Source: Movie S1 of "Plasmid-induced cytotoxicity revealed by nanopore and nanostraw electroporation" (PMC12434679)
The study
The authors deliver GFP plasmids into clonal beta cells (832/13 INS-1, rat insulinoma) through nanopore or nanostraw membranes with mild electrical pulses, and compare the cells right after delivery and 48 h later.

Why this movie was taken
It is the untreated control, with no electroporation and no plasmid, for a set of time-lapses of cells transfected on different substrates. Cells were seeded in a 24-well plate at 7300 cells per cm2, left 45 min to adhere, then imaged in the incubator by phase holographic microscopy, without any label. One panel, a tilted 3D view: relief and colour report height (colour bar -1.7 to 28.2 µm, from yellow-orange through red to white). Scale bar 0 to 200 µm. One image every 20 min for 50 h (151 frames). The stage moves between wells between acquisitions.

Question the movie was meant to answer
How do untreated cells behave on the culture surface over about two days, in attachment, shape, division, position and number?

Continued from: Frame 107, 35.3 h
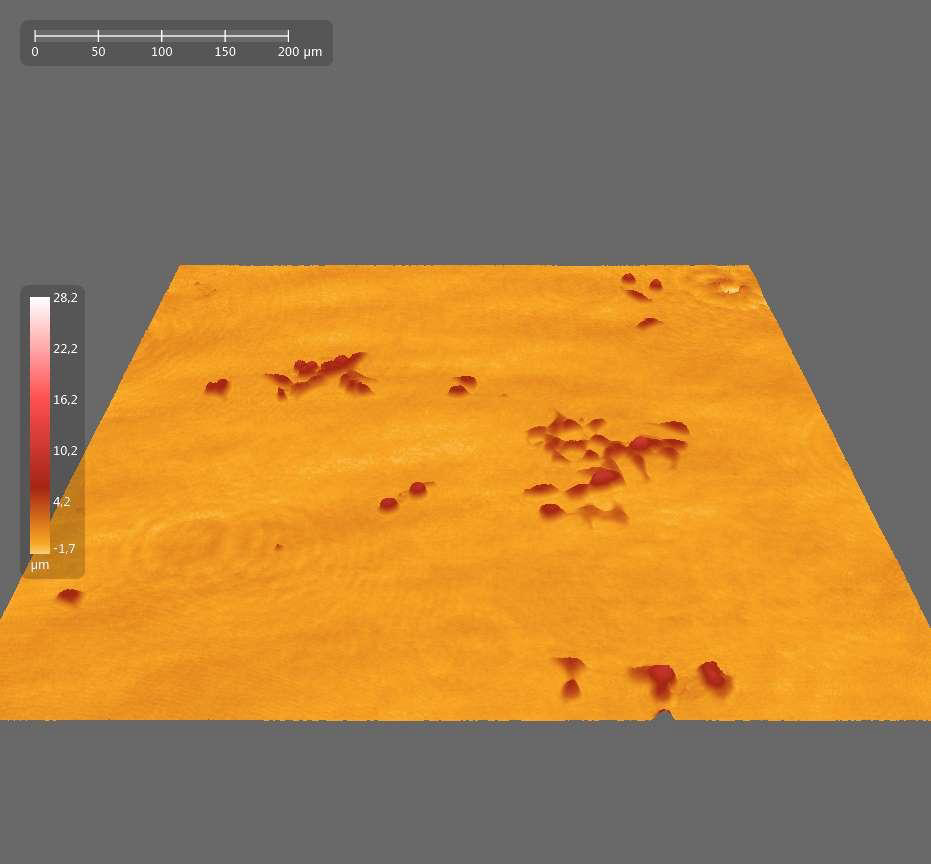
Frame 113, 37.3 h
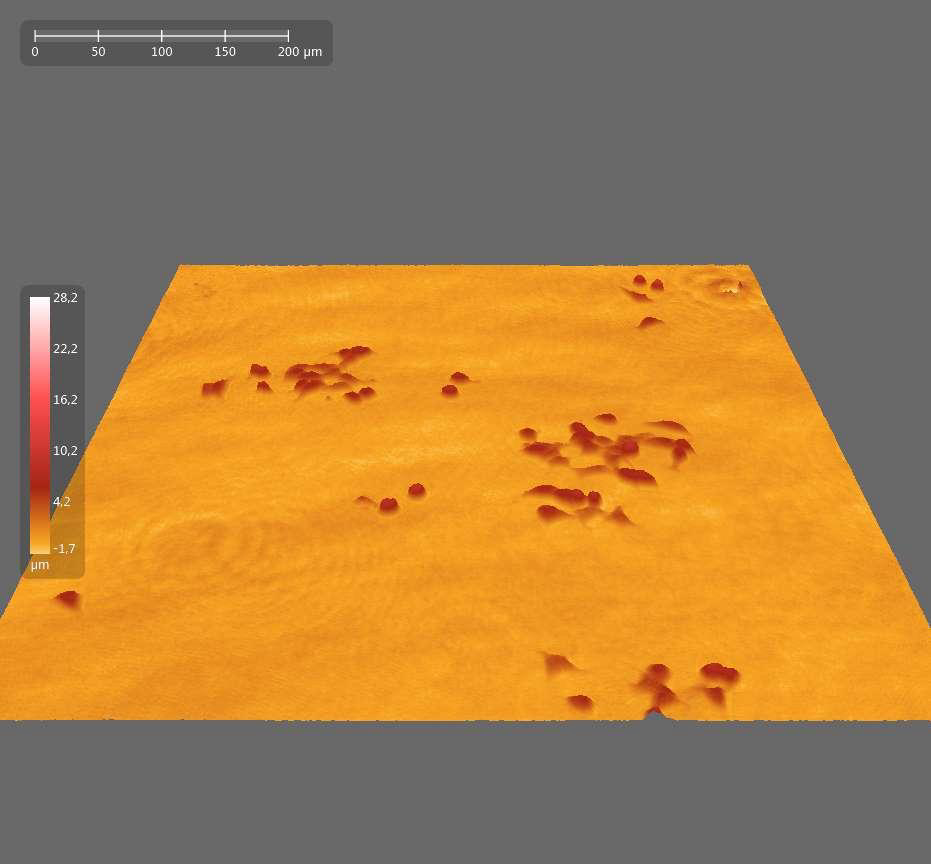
Traction is now opening the groups while cells round up within them, so division probably contributes but is hard to separate from parting of crowded cells. The best candidate is at the side of the far group, where a spread cell becomes a compact dome by 36 h and two bodies lie there by 36.3 h, still distinct but touching at 37.3 h. A second body already lay close by, so cytokinesis is unproven. In the original patch, several thin areas round into small domes at 36.3-36.7 h, and a tall body stretches diagonally, then splits by 37 h. Its lack of clear rounding suggests stacked cells pulled apart.

The far group's bar unpacks into separate cells, and the near-edge bar divides into a thicker and a thinner part by 37.3 h. The earlier isolated pair touches, then separates again, showing reversible contact. The strand-bearing pair remain domed as the strand shifts to the other one, supporting debris.

The small speck drifts to the far group at roughly 90-120 µm per hour on a heading different from the newcomer's, so local flow still moves unattached matter on the second day.

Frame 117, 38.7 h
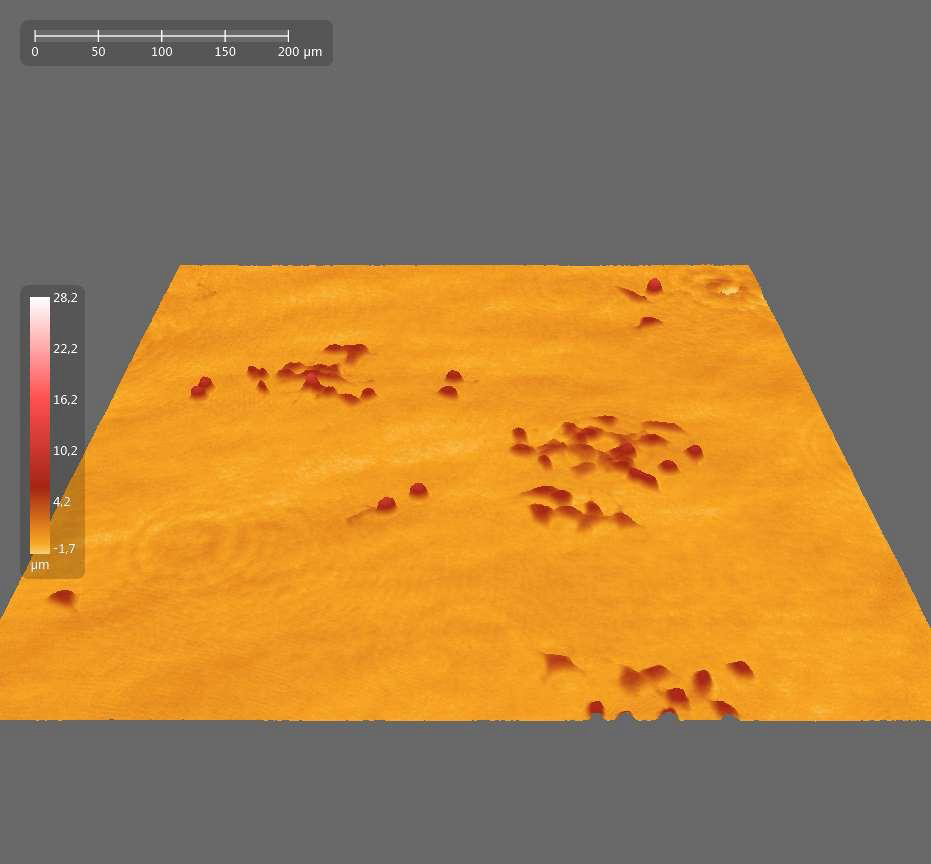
Neighbours keep parting and rejoining, and no new division is secure. The outlying body at the far group's edge shortens by 38 h, broadens at 38.3 h and is two touching bodies at 38.7 h. Two cells had already merged there at 32 h and showed two lobes at 33-34 and 37.3 h, so this is most simply the same pair restacking.

At the original patch's side, a hooked mass yields two separate domes by 38 h that stay apart. Nearby, a long bar becomes two domes by 38 h, then a bar again joined to the patch by 38.7 h, so two bodies alone do not prove division. The far-corner pair similarly gathers into one taller dome by 38 h, another reversible contact.

Near the edge, a lobed pair parts by 37.7 h and one cell moves outward. More cells meet the field boundary at 38.7 h, so migration across it also changes the count. The strand-bearing pair remain unspread.

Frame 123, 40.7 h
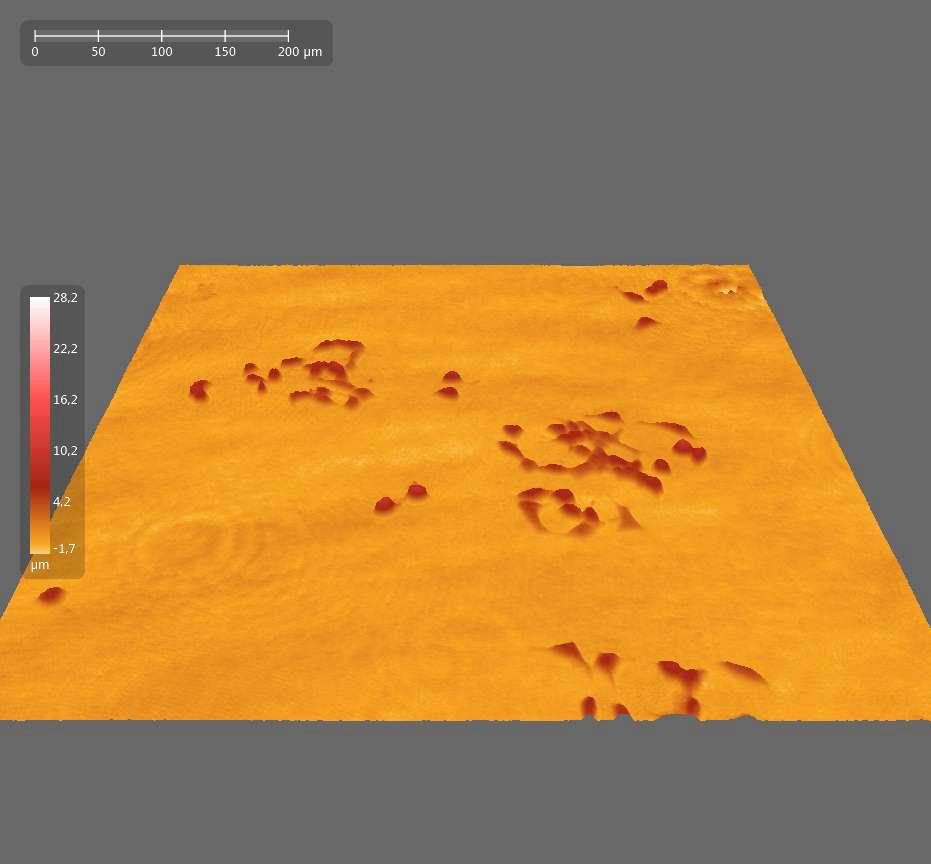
The original patch is being remodelled into cords around open gaps, as traction on the plastic probably pulls cells apart while their cadherin contacts hold. Its scattered side cells link into a curved chain between 39.3 and 40 h, which then stretches around a widening gap. The neighbouring subgroup opens similarly into a ring with a thin bridge by 40.3 h, so the cells lengthen instead of detaching.

Near the edge, a broad cell is left with a long strand toward its neighbours at 39.3-39.7 h, becomes a spindle by 40.3 h and is compact beside the triangular cell by 40.7 h. That sequence fits crawling with rear retraction. Two other cells there join, and one stretches out thin.

The lone dome at the patch's outer side gains a partner: an adjoining cord cell bridges to it at 40.3 h, contracts, and by 40.7 h sits against it as a second lobe. Tension along a shared contact probably hauled it across, with no division needed. The outlying pair beside the far group gathers into one compact body by 39.3 h. The strand-bearing pair stay domed while the strand swings passively around.

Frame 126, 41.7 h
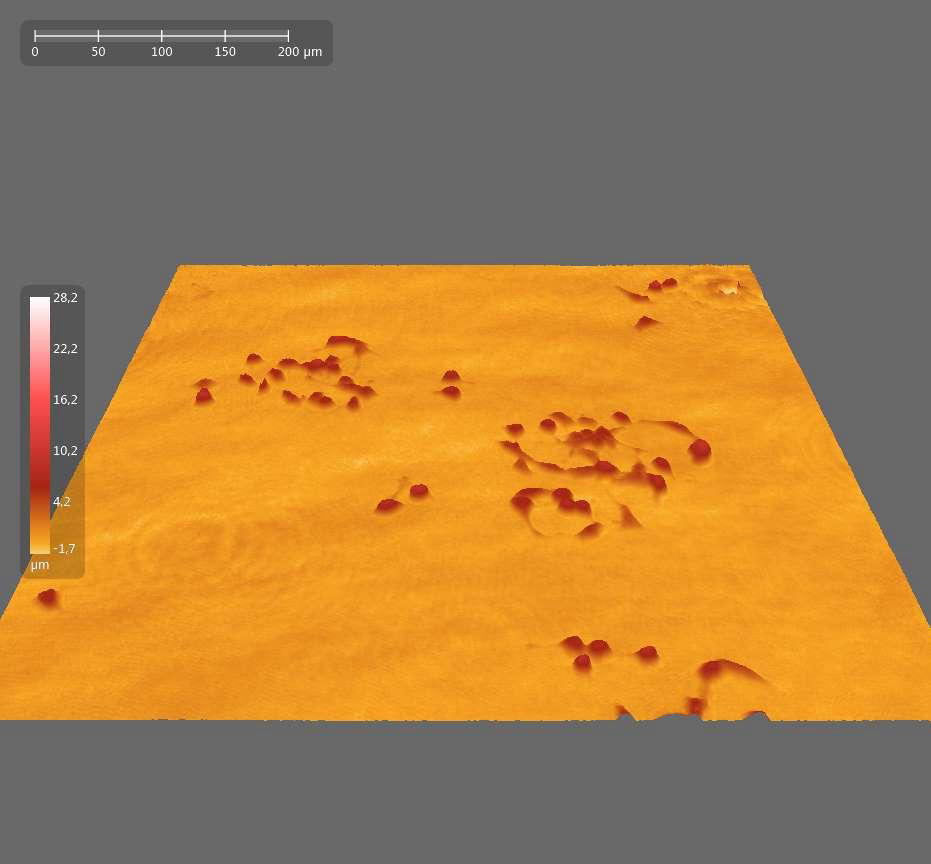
The near-edge cells are exchanging partners as traction and cohesion shift. The joined pair stretches at 41.0 h and parts by 41.3 h. One cell briefly bridges to the triangular cell's neighbour, then moves off alone, while the other merges with the spindle by 41.7 h. The cell at the field edge moves inward and joins the triangular cell and its neighbour, covering most of the distance in the last 20 minutes. The triangular cell's tail pointed toward it, so retraction of an attached tail might have hauled it in faster than crawling would.

At the patch's outer side, the dome and the cord cell that joined it at 40.7 h do not separate: they gather into one tall body by 41.0 h that rounds by 41.7 h. One cell climbing the other under cohesion explains this, so the tall rounding is not good evidence of mitosis. The outlying compact body at the far group parts by 41.3 h into a dome and a flatter body, again showing reversible contact. The patch's ring thins, and the far group opens into smaller domes.

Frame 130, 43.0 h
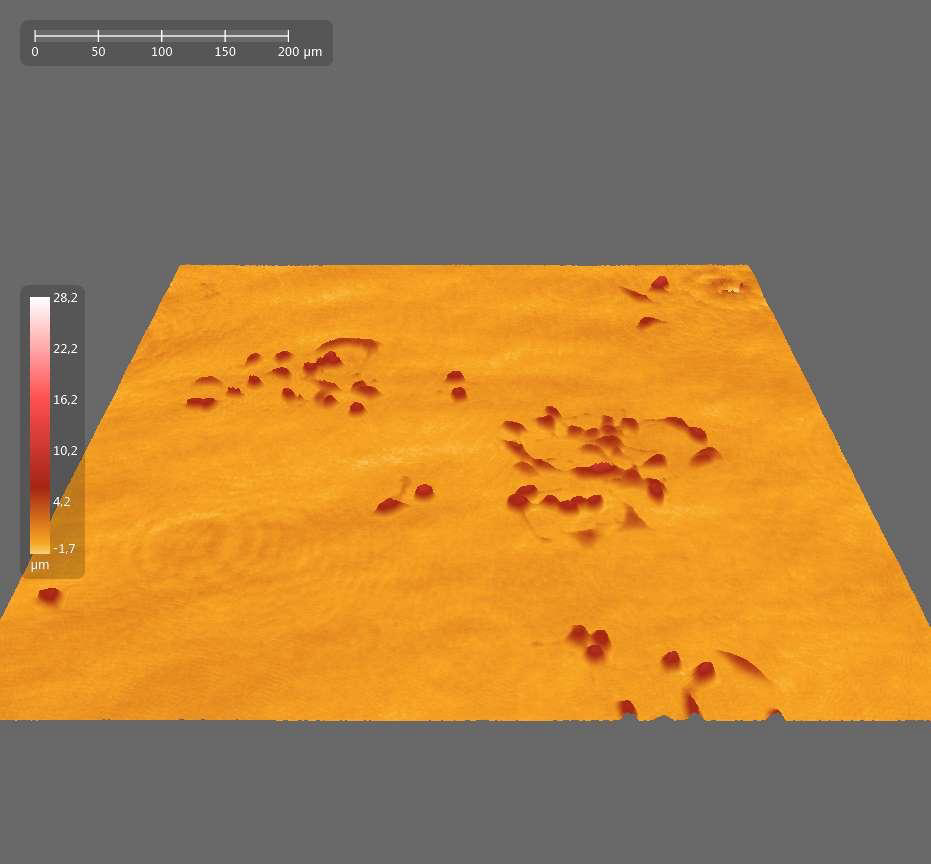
Division is probably still adding cells while traction keeps opening the cords. In the patch's ring, a compact dome at 42.0-42.3 h gives way to two smaller bodies at 42.7 h, and by 43.0 h they line up with their two neighbours in a row of four lobes. Three bodies become four with no visible arrival, which fits rounding and cytokinesis, though a hidden stacked cell could look the same. The ring's outer arc flattens and opens.

The tall mass at the patch's outer side sinks from 42.0 h, stretches along the adjoining cord, becomes two-lobed at 42.7 h and parts by 43.0 h, one body staying with the cord. Two cells had come together there at 40.7 h, so unstacking explains the parting without division.

Near the edge, the long joined mass parts in the last 20 minutes into a compact dome and a thin spindle, probably as tension breaks their contact, while the adjacent trio tightens, then loosens slightly. The far-corner pair merges again by 42.7 h, another reversible contact.

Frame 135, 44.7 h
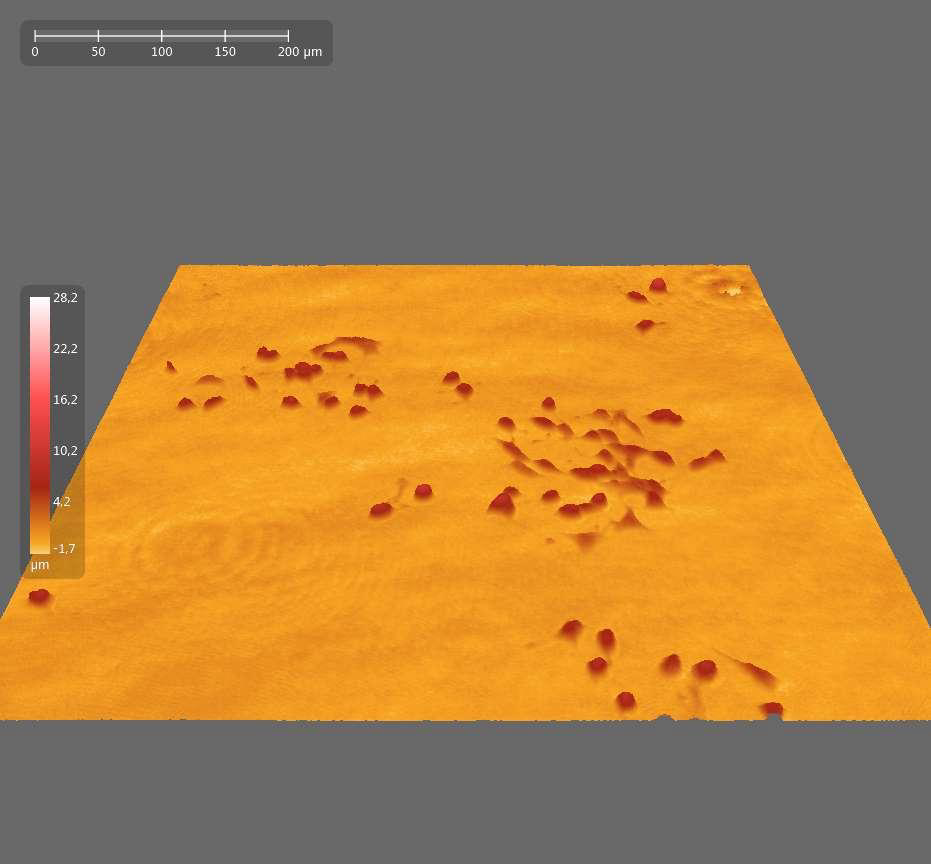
Traction and cohesion keep remodelling the groups, and no new division is clear. At the original patch's outer side, the cord cell and the body left with it at 43.0 h contract together into a tall, compact mass by 43.7-44.0 h, then lengthen into a low two-lobed bar by 44.3-44.7 h. Two cells went in and two lobes come out, so piling and unpacking suffice. In the ring, one of the four lobes flattens thinly between its neighbours from 43.3 h but remains, so the division suggested at 42.7 h still stands.

On the patch's other side, clustered domes pile into a tall, pointed mass by 44.7 h, probably through cohesion. The near-edge trio instead loosens into three separate domes. The neighbouring spindle bunches its body toward one end, leaving a thin tail, as in crawling with delayed rear retraction, while a cell beside it flattens thinly from 43.7 h.

In the far group, an outlying bar parts as central cells gather and two edge cells join. The strand-bearing pair stay domed.

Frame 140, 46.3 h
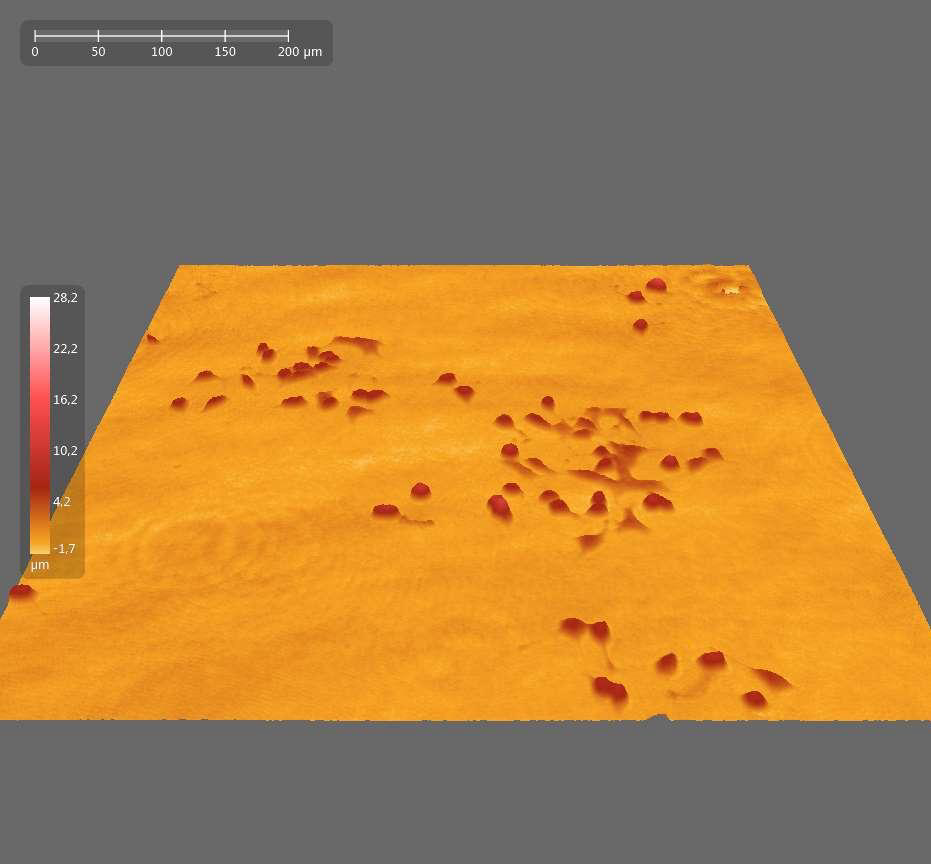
Cells are rounding out of the cords while neighbours keep exchanging partners, so division probably continues. The best candidate is at the original patch's outer side: the two-celled bar gains a tall peak at 45.0 h, is three small bodies at 45.3 h, and rests as a touching pair beside a single by 46.0-46.3 h. Two cells had come together there by 43.7 h, so the third fits mitotic rounding and cytokinesis, unless another cell was hidden in the stack. On the patch's opposite flank, a thin cord cell becomes a tall dome within the last 20 minutes, consistent with rounding before mitosis or sudden detachment and recoil. The pointed mass lowers, then regathers into a tall body from 46.0 h; its outcome is open.

Near the edge, one cell leaves two neighbours and piles against the outermost by 46.0 h, leaving a thin strand toward its former partners, probably a retraction fibre or stretched contact. The dome beside the spindle turns two-lobed at 45.3-45.7 h and gathers again, so it did not divide visibly.

The strand-bearing pair stay domed as the strand swings free, consistent with debris.

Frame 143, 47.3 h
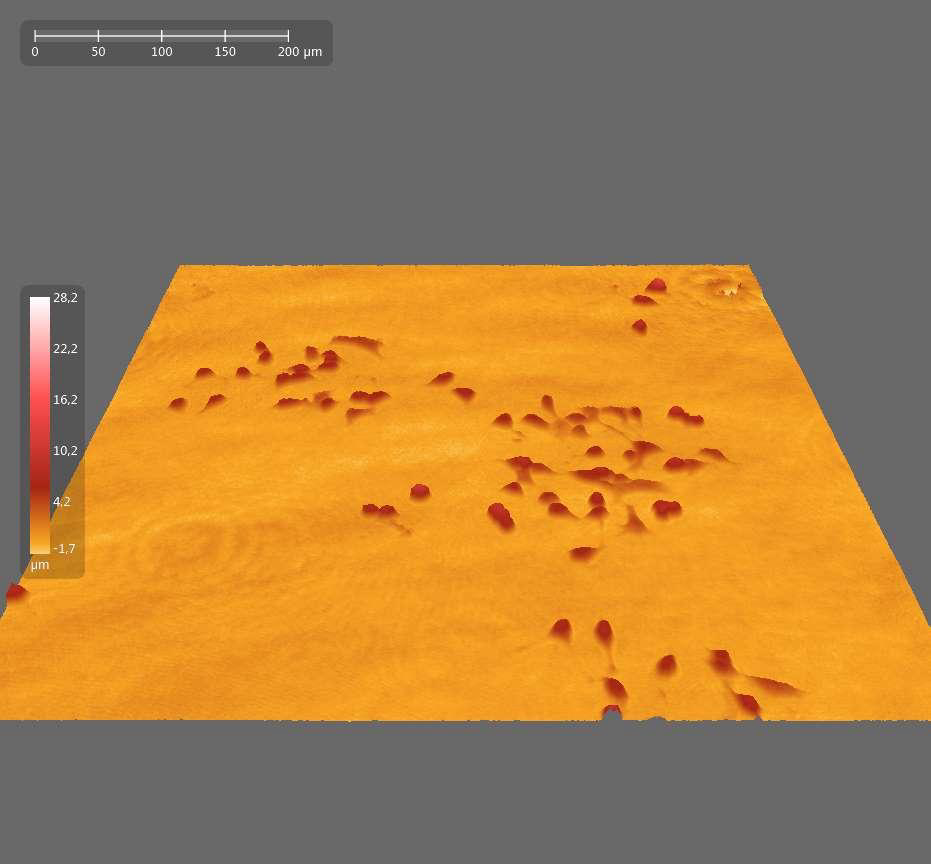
The cells are still trading tension between neighbours, and the tall dome flagged on the original patch's flank now looks less like mitosis: by 47.0-47.3 h it sinks back into a low, pointed shape joined to the cord, without two clear daughters. Contraction or recoil followed by re-spreading fits better.

A stronger division candidate is one of the strand-bearing pair, which lengthens from 46.0 h and by 47.0-47.3 h has two lobes with no neighbour seen arriving. The pair was already two-lobed by 25-27 h and its origin was not seen, so no cycle time follows, and stacked cells unpacking remains possible. A thin cell outside the patch rounds into a dome in the last 20 minutes; its outcome is open.

In the patch, a two-lobed bar divides its cells between the ring and an outer neighbour. Near the edge, the piled pair parts, one cell reaching the field boundary, and the bridged pair separates by 47.3 h. Another cell withdraws a thin curved extension and links to the outer cell, probably repolarising.

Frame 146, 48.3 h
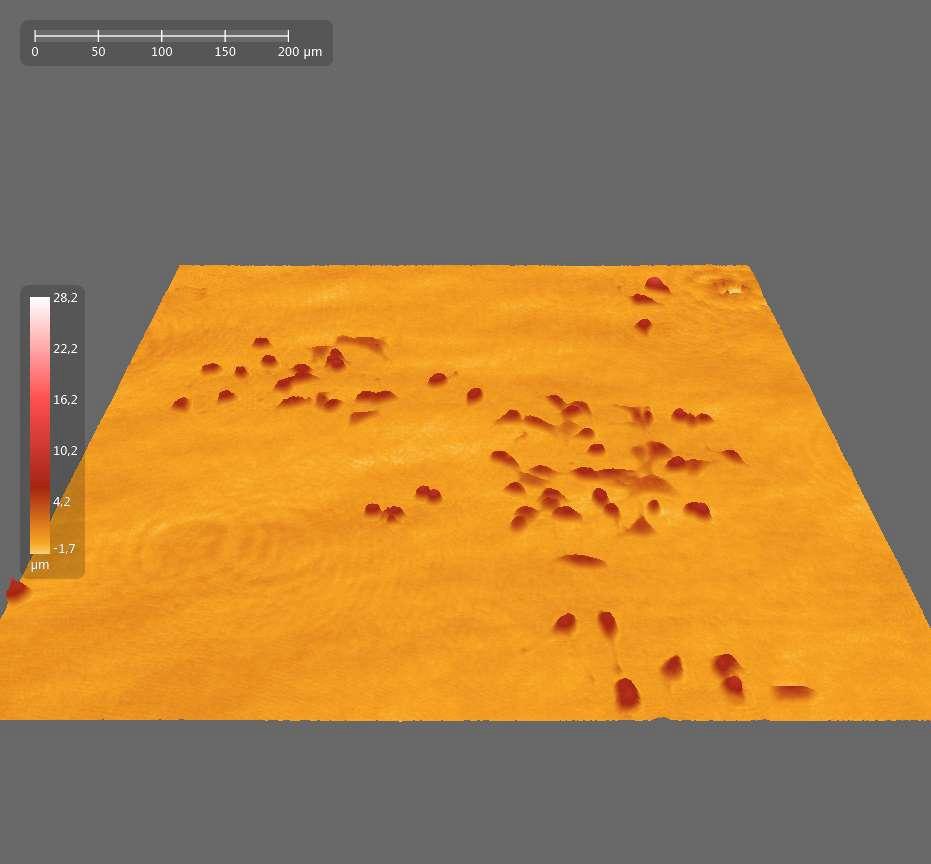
The strongest sign of continued division now comes from the strand-bearing pair. One member, already two-lobed, parts into two barely touching bodies, and by 48.3 h the other, a lone dome until 48.0 h, is also two-lobed with no neighbour seen arriving. Near-synchronous splitting is known for sister cells, so this would fit two sisters born together. Their birth was not seen, though: two lobes were already present at 25.3 and 27.0 h, so no cycle time can be read, and the newest lobes could yet regather.

Shape alone misleads elsewhere. The cell below the original patch, probably the one flagged at 47.3 h, rounds fully by 47.7 h and then flattens into a single thin spindle, so contraction and re-spreading fit better than mitosis. At the patch's outer side, the tall bar pivots, sinks against its neighbours and opens into two lower lobes; a nearby lumpy body pulls in two. Division or unstacking could explain either.

Near the edge, the boundary cell and its neighbour apparently merge into one larger dome, while two cells pair up and the thin one detaches, another exchange of partners.

